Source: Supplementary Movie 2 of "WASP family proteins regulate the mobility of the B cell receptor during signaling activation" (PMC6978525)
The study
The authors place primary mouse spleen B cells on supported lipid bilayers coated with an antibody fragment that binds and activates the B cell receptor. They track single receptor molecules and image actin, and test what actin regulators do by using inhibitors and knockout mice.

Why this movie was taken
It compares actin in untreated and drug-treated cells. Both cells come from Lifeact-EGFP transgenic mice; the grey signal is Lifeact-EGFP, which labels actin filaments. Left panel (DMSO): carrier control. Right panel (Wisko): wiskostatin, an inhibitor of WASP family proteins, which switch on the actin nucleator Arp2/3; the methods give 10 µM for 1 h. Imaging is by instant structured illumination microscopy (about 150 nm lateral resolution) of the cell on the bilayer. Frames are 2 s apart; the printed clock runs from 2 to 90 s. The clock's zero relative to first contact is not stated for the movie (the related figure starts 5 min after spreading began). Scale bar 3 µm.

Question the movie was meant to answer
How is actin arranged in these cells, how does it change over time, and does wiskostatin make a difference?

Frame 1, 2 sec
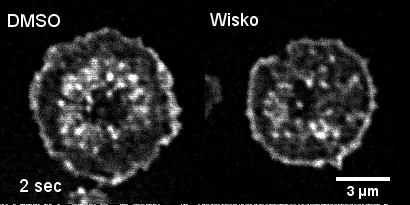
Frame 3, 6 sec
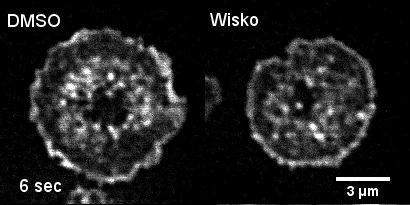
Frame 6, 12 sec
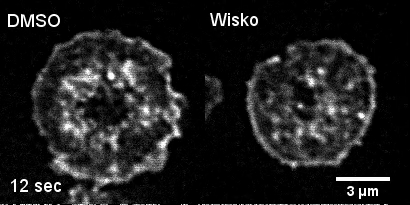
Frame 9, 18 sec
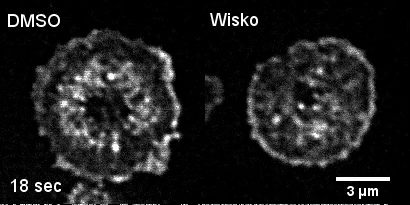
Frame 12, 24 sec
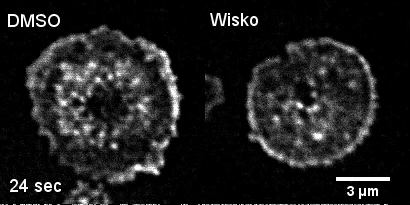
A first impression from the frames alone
One compact actin focus keeps its position for almost the whole movie while its neighbours turn over within seconds. Seen: a round focus at the same place at 2 s is strong to about 22 s, weak at 24-30 s, strong again from about 32 s, and still detectable as part of a small branched patch at 90 s. Neighbouring foci come and go. Established: most actin foci on antigen-bearing membranes are reported to be short-lived. Inference: there may be a second, stable class of actin site, such as an adhesion, podosome-like core, or long-lived receptor or uptake site. The weak phase means it could be repeated assembly at one anchor rather than one stable structure.

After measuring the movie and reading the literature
One actin spot outlasts its short-lived neighbours
In one untreated B cell, one actin spot beside the actin-poor centre stays in place for the whole 90-second movie while most others last seconds, but bright spots in this cell generally live long, so the spot need not be a separate stable kind of actin site.

B cells pressed onto an antigen-like bilayer form a ring of small actin foci around an actin-poor centre. The first reader noticed one focus on the inner edge of the control cell's ring that seems to stay put. It does: 1 focus in 1 control cell is a local maximum in 45 of 45 frames, one gapless track held to about 30 nm, and the longest control track in 27 of 27 settings. The median track lasts 4-6 s. Rotated surrogates fill the site in at most 29% of frames, so it is not a succession of passers-by.

The weak phase is real but is not a disappearance. Around frames 12-15 the focus loses roughly half its contrast while the ring dims 15-20%, then recovers in place. Recovery and shape change argue against inert debris. Whether filaments are stable or renewed within 2 s is untested.

The proposed second class of site fails its main test. Bright foci in this cell live long, 5-30 frames. If bright foci share one lifetime distribution, a 45-frame track appears in 8-46% of simulations; in the wiskostatin cell a 44-frame track appears in 11-40%. This match is lenient, because long tracks are more often scored bright. Without it, the chances are 0.6-11% and 0.4-3.0%, so a second class is unproven rather than excluded. Model comparison in the control is divided: one population at two thresholds, weakly two at the third.

What remains unusual is immobility. The control focus has the lowest jitter of 54 tracks, also in its unclipped weak frames. The wiskostatin cell's long focus does not repeat this: it is 5th of 20, its length falls to 30-34 frames at tight linking, and other tracks nearly match it at loose linking. I therefore make no claim about drug resistance or one site per cell.

The paper calls foci highly dynamic, shows 9 s of stills, and filters immobile signal from its flow analysis. Supplementary Fig. 8 and Fig. 8 add nothing on this. The nearest paper reports that most foci in primary B cells last under 5 s, with a distribution I could not view; germinal centre B cells have stable central foci. What is left is one well-measured stationary focus. Unclipped recordings of many cells, photobleaching of single foci, and receptor, adhesion and centrosome markers would decide.

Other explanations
1. Distinct stable site (podosome-like core, adhesion, receptor or uptake site), about 12%. For: lowest jitter, unmatched-lifetime tests. Against: brightness-matched lifetimes; other long foci (e.g. (101,109), at least 30 frames, cut off by the end); the wiskostatin focus is only 5th of 20 for immobility and is rivalled by foci of 43 and 40 frames at the widest link radius. 
2. Fluorescent debris, about 8%. For: immobile while the outline's centroid moves 9 px. Against: dims to under half and recovers, changes shape, fades late; interior network drift is under 1 px, so fixity alone does not point to debris. 
3. Centrosome-linked actin, about 5%. For: near the centre in both cells; B cells have centrosomal F-actin (PMC4802043). Against: about 1.3 µm off-centre in the control, behaves like membrane foci; no marker, untested. 
4. Unrelated foci successively in one spot, about 4%. Against: surrogates reach at most 29%, and steps stay sub-pixel through the weak phase. A neighbour about 8 px away that brightens at frames 12-15 is resolved separately. 
5. Hot pixel, repeated frames or drift, about 1%.

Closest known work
PMC6917489 (opened), nearest: primary mouse B cells on antigen-loaded membrane sheets, TIRF at 100 ms; most foci last under 5 s, appearing stochastically, merging and splitting; the lifetime distribution is plotted but I could not see it, so a long tail may already be there. Src-family and Syk inhibitors lengthen lifetimes and reduce mobility. Left as new: one stationary focus followed for 90 s. 
PMC8236648 (opened): germinal centre B cells on Fab' bilayers form stable, WASp-dependent central F-actin foci, seen up to 20 min in about 70% of cells. Differs: germinal centre cells and central protrusions. 
PMC10715734 (opened): splenic Lifeact B cells; inner foci move centripetally and wiskostatin shortens lifetimes. Differs: moving foci. 
PMC5708734 (opened): actin nodes in fibroblasts that recruit podosome proteins. PMC4802043 (opened): centrosomal actin in B cells. PMC4355629 (opened): T cell foci, no lifetime in the passages read.

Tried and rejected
Hot pixel, repeated frames, drift. Chance succession. Second class by lifetime: rejected as unproven after brightness-matched simulation. Wiskostatin two-population fits: BIC 662.9/662.6, 421.6/418.5, 229.9/227.0, slightly favouring two, but at the first two thresholds the slower class has a hazard of about 0.1 per frame, i.e. about 20 s, not a stable class. My earlier suggestion of about one anchored site per cell that survives wiskostatin: withdrawn, as the wiskostatin focus ranks 5 of 20 for jitter (0.83 px versus 1.00 in bright others, n=7) and is rivalled by tracks of 43 and 40 frames at wide linking. Clipping as the cause of low jitter: rejected. Static-spot maps were swamped by labels, the scale bar and a neighbouring cell fragment, so not used.

